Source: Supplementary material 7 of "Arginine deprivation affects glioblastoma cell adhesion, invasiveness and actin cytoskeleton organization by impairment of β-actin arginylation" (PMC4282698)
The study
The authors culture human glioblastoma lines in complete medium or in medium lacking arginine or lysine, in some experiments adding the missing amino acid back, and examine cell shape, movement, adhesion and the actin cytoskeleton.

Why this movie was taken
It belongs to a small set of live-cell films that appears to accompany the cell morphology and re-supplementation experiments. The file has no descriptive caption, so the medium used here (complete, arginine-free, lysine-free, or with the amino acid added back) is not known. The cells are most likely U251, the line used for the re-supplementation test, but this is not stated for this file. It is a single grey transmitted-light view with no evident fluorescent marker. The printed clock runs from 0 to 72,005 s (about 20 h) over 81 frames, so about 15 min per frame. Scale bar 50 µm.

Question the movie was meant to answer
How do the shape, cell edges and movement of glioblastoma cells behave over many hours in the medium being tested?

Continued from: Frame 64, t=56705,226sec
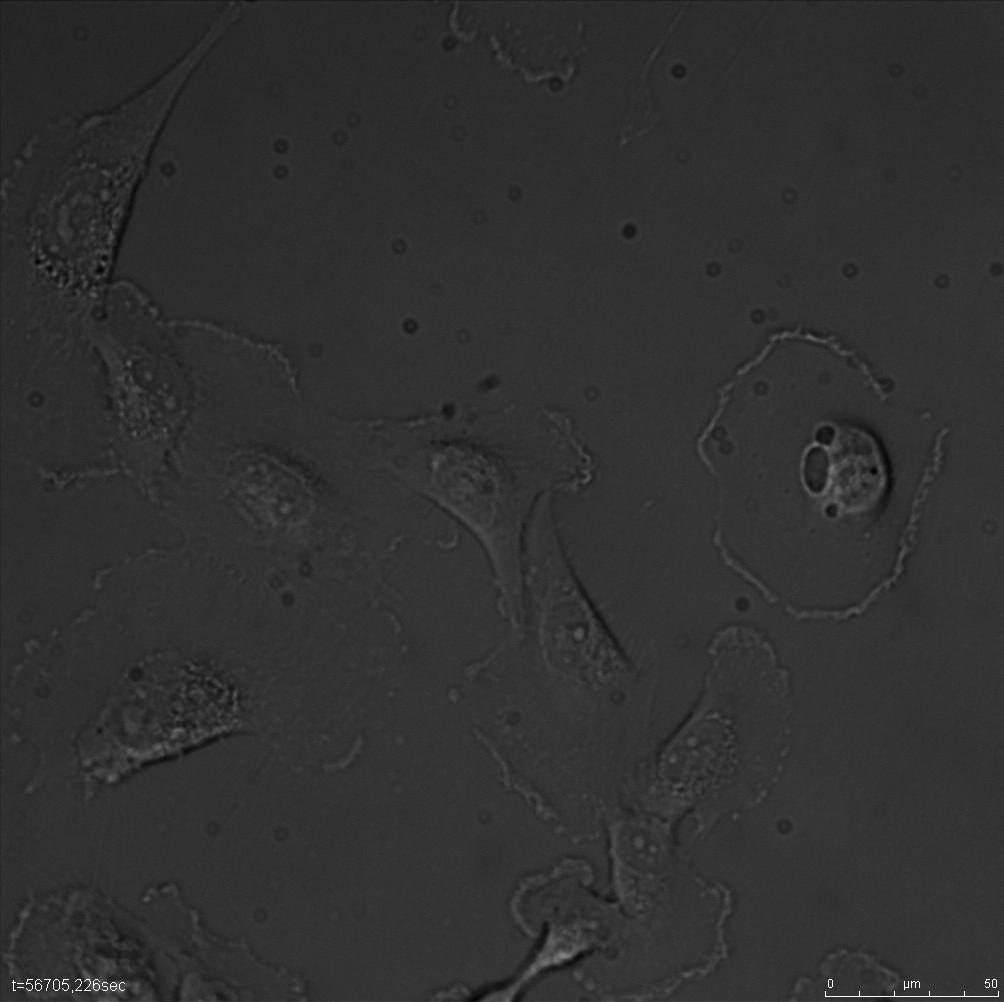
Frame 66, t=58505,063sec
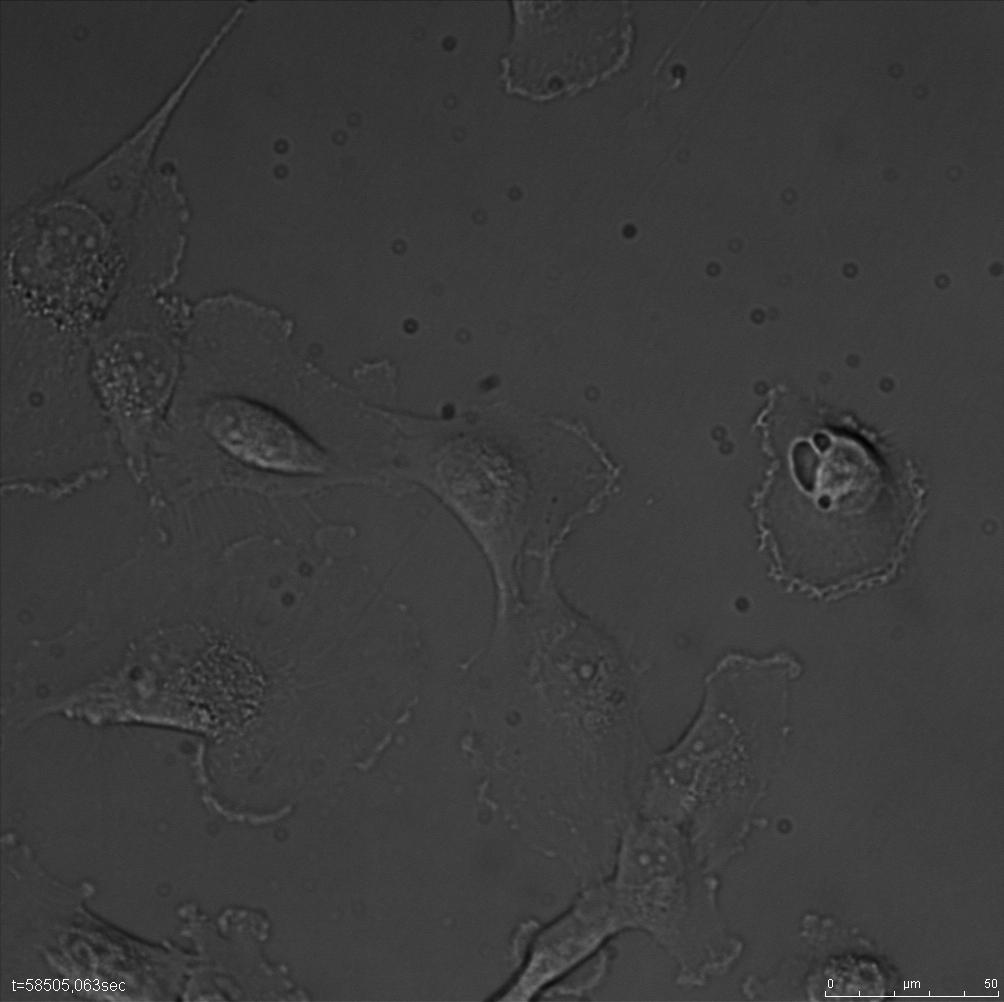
The cells keep switching contractile flanks to protrusive ones, and sheets can be rebuilt on the opposite side within 15 minutes. The vacuolated cell first withdraws its lower sheet, leaving short radial fibres, and spreads toward its upper side. It then reverses, regrowing a smaller sheet below, about 50 by 60 µm, so repeated spreading yields little travel. Its neighbour's taut edge relaxes: small ruffles break through, the body flattens and the nucleus moves about 11 µm farther away, so that contraction was also temporary. The triangular cell's ruffled front extends into the space beside the receding tip.

Two granular left-hand cells put out lamellae where their flanks had been taut, probably through local Rac-driven actin assembly as tension falls. Between them, the broad flat cell does the opposite: its body compacts into a thick spindle and shifts roughly 15 µm upward, leaving straight retraction fibres along its lower edge, consistent with myosin contraction after adhesions release.

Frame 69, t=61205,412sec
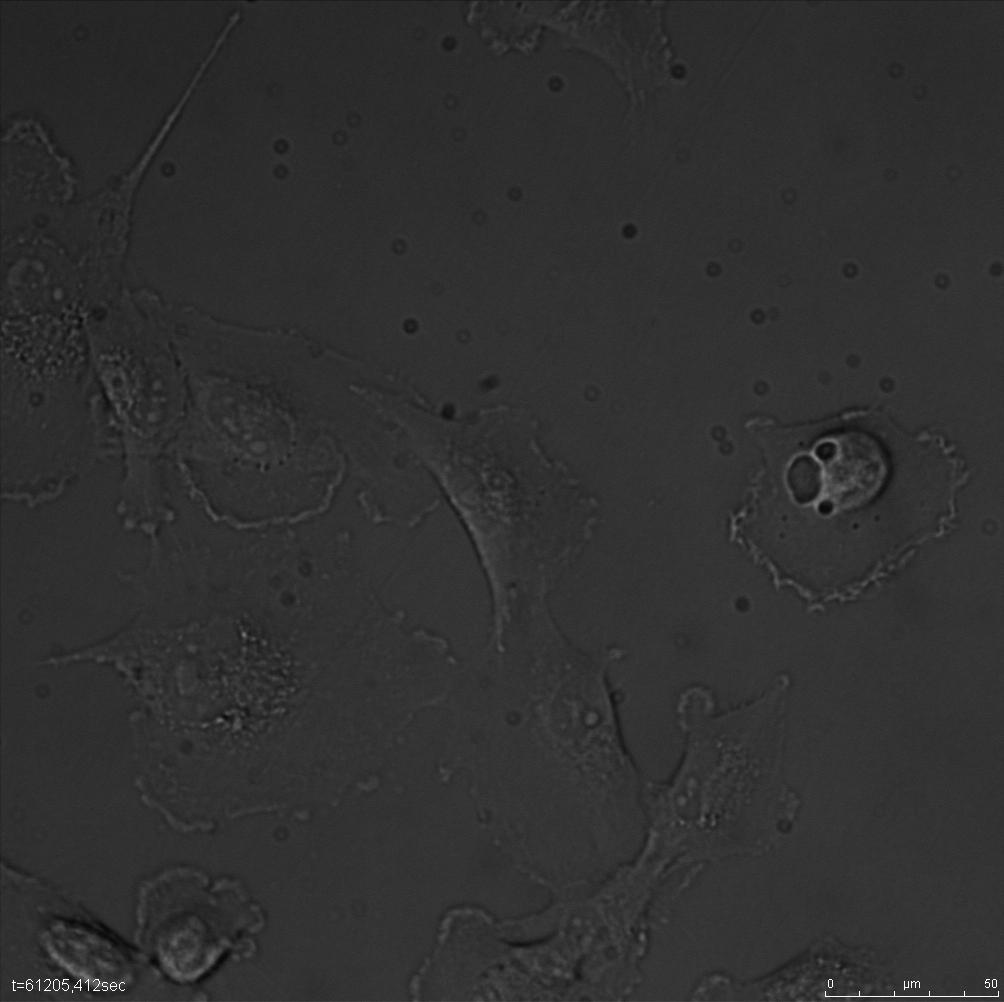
The cells keep converting contraction into renewed spreading. The broad flat cell's thick spindle re-flattens over about 30 minutes, then pushes a ruffled lamella from the edge that had left retraction fibres. Its compaction was therefore reversible, probably through falling myosin tension and renewed actin assembly. The granular cell below likewise loses its taut lower flank as ruffled lamella spreads there.

The vacuolated cell enlarges its sheet to roughly 75-80 µm, withdraws its lower part within 15 minutes, then regrows it while the body scarcely moves. At its widest, the sheet comes near the advancing front of the cell below, which then retreats into a concave, taut edge with one small ruffled lobe. Contact repulsion could explain this, but no contact is clear and both cells reversed before.

The thick spindle cell that had entered from the lower margin relaxes within one step into a flatter, granular body behind a ruffled fan. The lower member of the right-hand pair now crawls toward it: its nucleus shifts about 30 µm, it gives up its own ruffled sheet on the opposite side, and a striated neck still links it to its partner.

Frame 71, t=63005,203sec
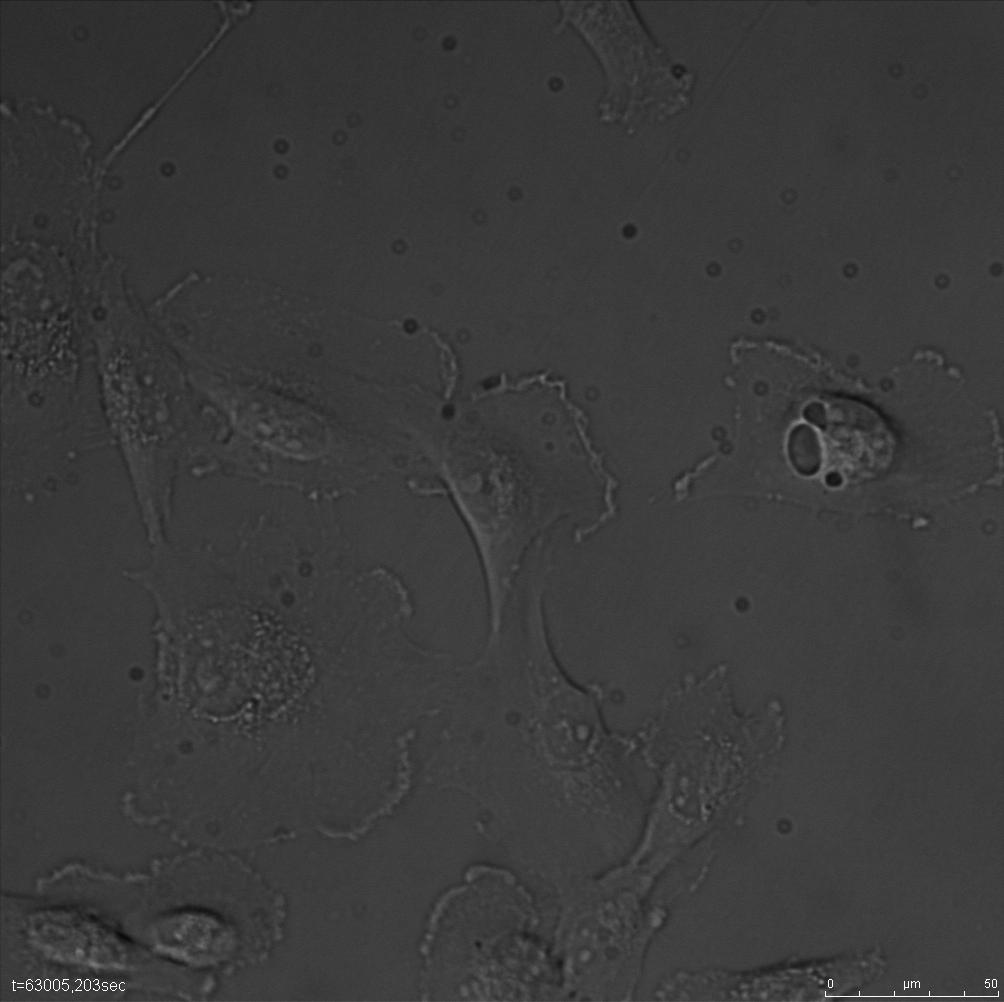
Contractile flanks again give way to protrusion, and sheets again come and go faster than bodies move. The broad flat cell withdraws its new lower lamella within 15 minutes while ruffles break out along its long, taut upper edge. That edge spreads into a thin sheet as the nucleus moves about 10 µm toward the neighbouring triangular cell, whose own front regains strong ruffles opposite its taut flank. Probably actin assembly and myosin tension have swapped sides in the broad flat cell.

The vacuolated cell first widens its sheet to about 90 µm, then pulls back the lower part by roughly 30 µm in one step, leaving a straight, taut edge and stretching sideways. Its body barely moves. Even at its widest the sheet stays about 25 µm from the granular cell below, which meanwhile enlarges its small ruffled lobe into a broader front, so this withdrawal needs no contact and probably reflects the vacuolated cell's own contractile cycle.

The granule-rich left-hand cell holds its pointed arm for 15 minutes, then loses it abruptly, and ruffles line the freed edge, consistent with adhesion release permitting local protrusion.

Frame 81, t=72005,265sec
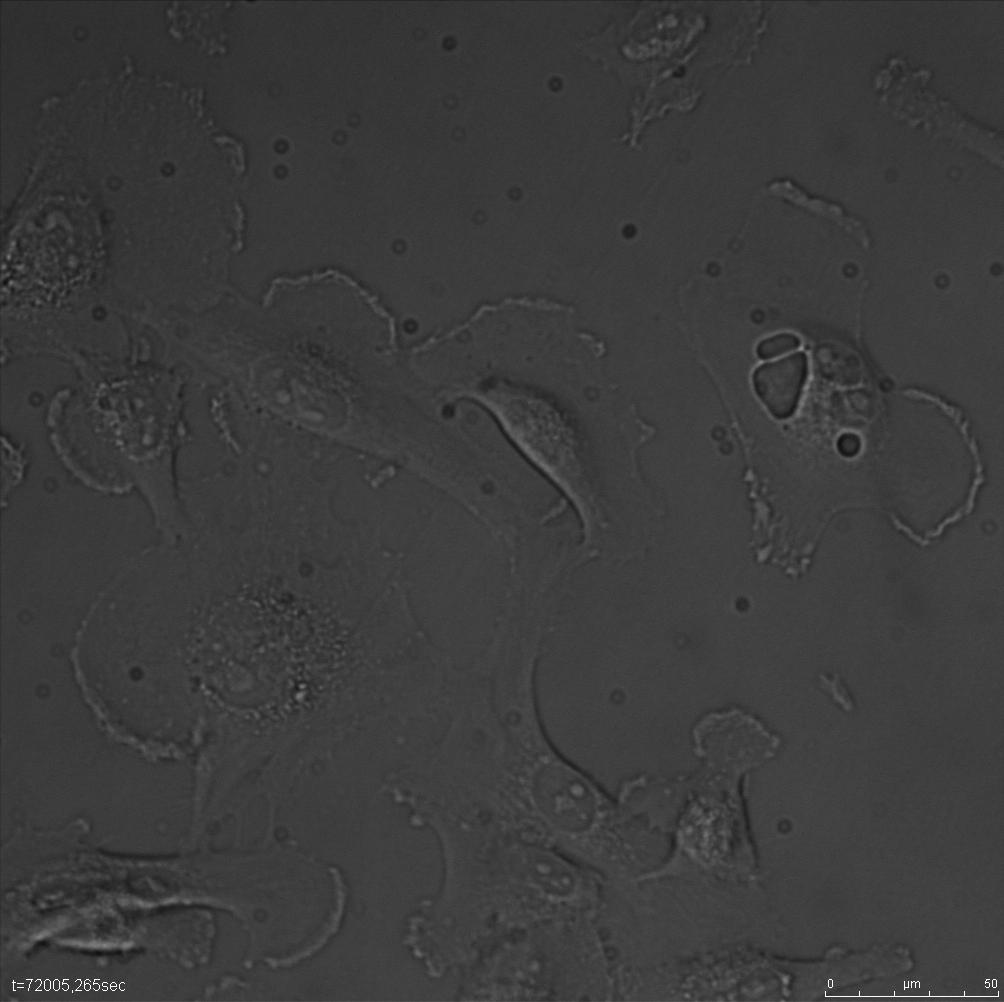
These cells end the 20 h film still crawling, and the triangular cell now holds one polarity throughout. Its contracted rear edge stays smooth while a ruffled lamella leads and its long tail draws in, so the body thickens and travels about 25 µm, as expected when myosin tension behind and actin assembly ahead stay aligned. The upper member of the right-hand pair instead pulls into a ruffle-tipped spindle, loses about 30 µm of front within 15 minutes, and rebuilds a fan within 30, without dividing.

At the left margin, the granular cell's long upper process thins to a strand and lets go. A new ruffled sheet then spreads within 30 minutes between it and the left-hand spindle cell, at first of uncertain ownership but finally surrounding the granular cell's nucleus, while the spindle cell shortens behind a small lamella.

The vacuolated cell ends flattened behind three competing fronts. Its largest vacuole has roughly doubled, from about 100 to 200 µm², and presses against a second one, which swelling or fusion could explain. Protrusion shows no progressive failure, so lasting paralysis of the actin machinery is unlikely, but without a matched control the condition stays unknown.

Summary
These glioblastoma cells crawl by coupling actin assembly at thin, ruffled lamellae to adhesion and, presumably, myosin contraction along smooth, taut edges and tails. From the start they are attached and spread, and they rebuild edges within one or two 15-minute steps while their bodies move more slowly. The dish drifts about 40 µm in the first 3.75 h and very little afterwards; beyond that drift, one cell had travelled roughly 45 µm by then. Near 7 h, the triangular cell swapped its taut and protrusive sides, and a long tail then retracted at least 55 µm within one step. By 10.25 h, parted neighbours were ruffling or crawling away, leaving retraction fibres. The vacuolated cell rounded and re-spread twice around 11-12 h, then between about 14 and 16 h collapsed, re-spread within 15 minutes and reversed polarity with little travel, while the triangular cell's tail belatedly released. At 20 h broad ruffled lamellae persist, and the triangular cell kept a contracted rear and leading lamella aligned through the last 2.5 h. Contacts sometimes preceded retraction, but other cells stayed touching or apparently overlapped.

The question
The movie answers this partly. It clearly shows behaviour in this culture: edges ruffle, spread and retract throughout, shapes alternate between flat sheets and taut spindles, and travel is intermittent because polarity often reverses. Frames at 0 s, 25,205 s, 36,905 s, 54,905 s and 72,005 s all show lamellae, and the last shows no general loss of spreading. Tail release around 25,205–26,105 s and the vacuolated cell's recovery by 54,905 s show the dynamics best. It does not show what the medium does. Persistent motility would suit complete or restored medium, but it cannot exclude deprivation: in later work, arginine withdrawal alone cut transwell migration of U251 and U87 glioblastoma cells by about half after 48 h rather than abolishing it [PMC7600648], and this film lasts 20 h with an unknown start relative to any medium change. Identified medium, matched controls and drift-corrected tracking are needed.

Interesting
First, ruffles often arose where a tether or taut edge had just let go, as after the separation near 10.25 h and along the left-hand cell's upper edge near 14 h. Falling tension may permit local Rac activity. The sequence recurred, but some fronts formed beside edges still taut, so my confidence is moderate. Laser-cutting tethers while imaging a Rac sensor and myosin would test it.

Second, one cell's largest vacuole grew steadily, from about 30 µm² near 10.5 h to about 65 at 12.75 h, 100 at 17.5 h and 200 at 20 h, with a few others beside it throughout. It enlarged across repeated rounding and spreading, so flattening alone does not explain it, and the cell kept protruding. Macropinosome fusion, lysosomal swelling or cell engulfment could be the cause; glioblastoma cells can accumulate large macropinosome-derived vacuoles when endosome traffic is disturbed [PMC3118192], but only one cell clearly did this here. Confidence in the growth is high, in the cause low. Dextran uptake, LAMP1 and membrane labelling would distinguish these.

Third, I noticed no completed division in 20 h, although rounding cells re-spread. Slow cycling or arrest is possible, but few cells were followed and several entered or left view. Confidence is low. EdU labelling, a FUCCI reporter and wider fields in each medium would test it.

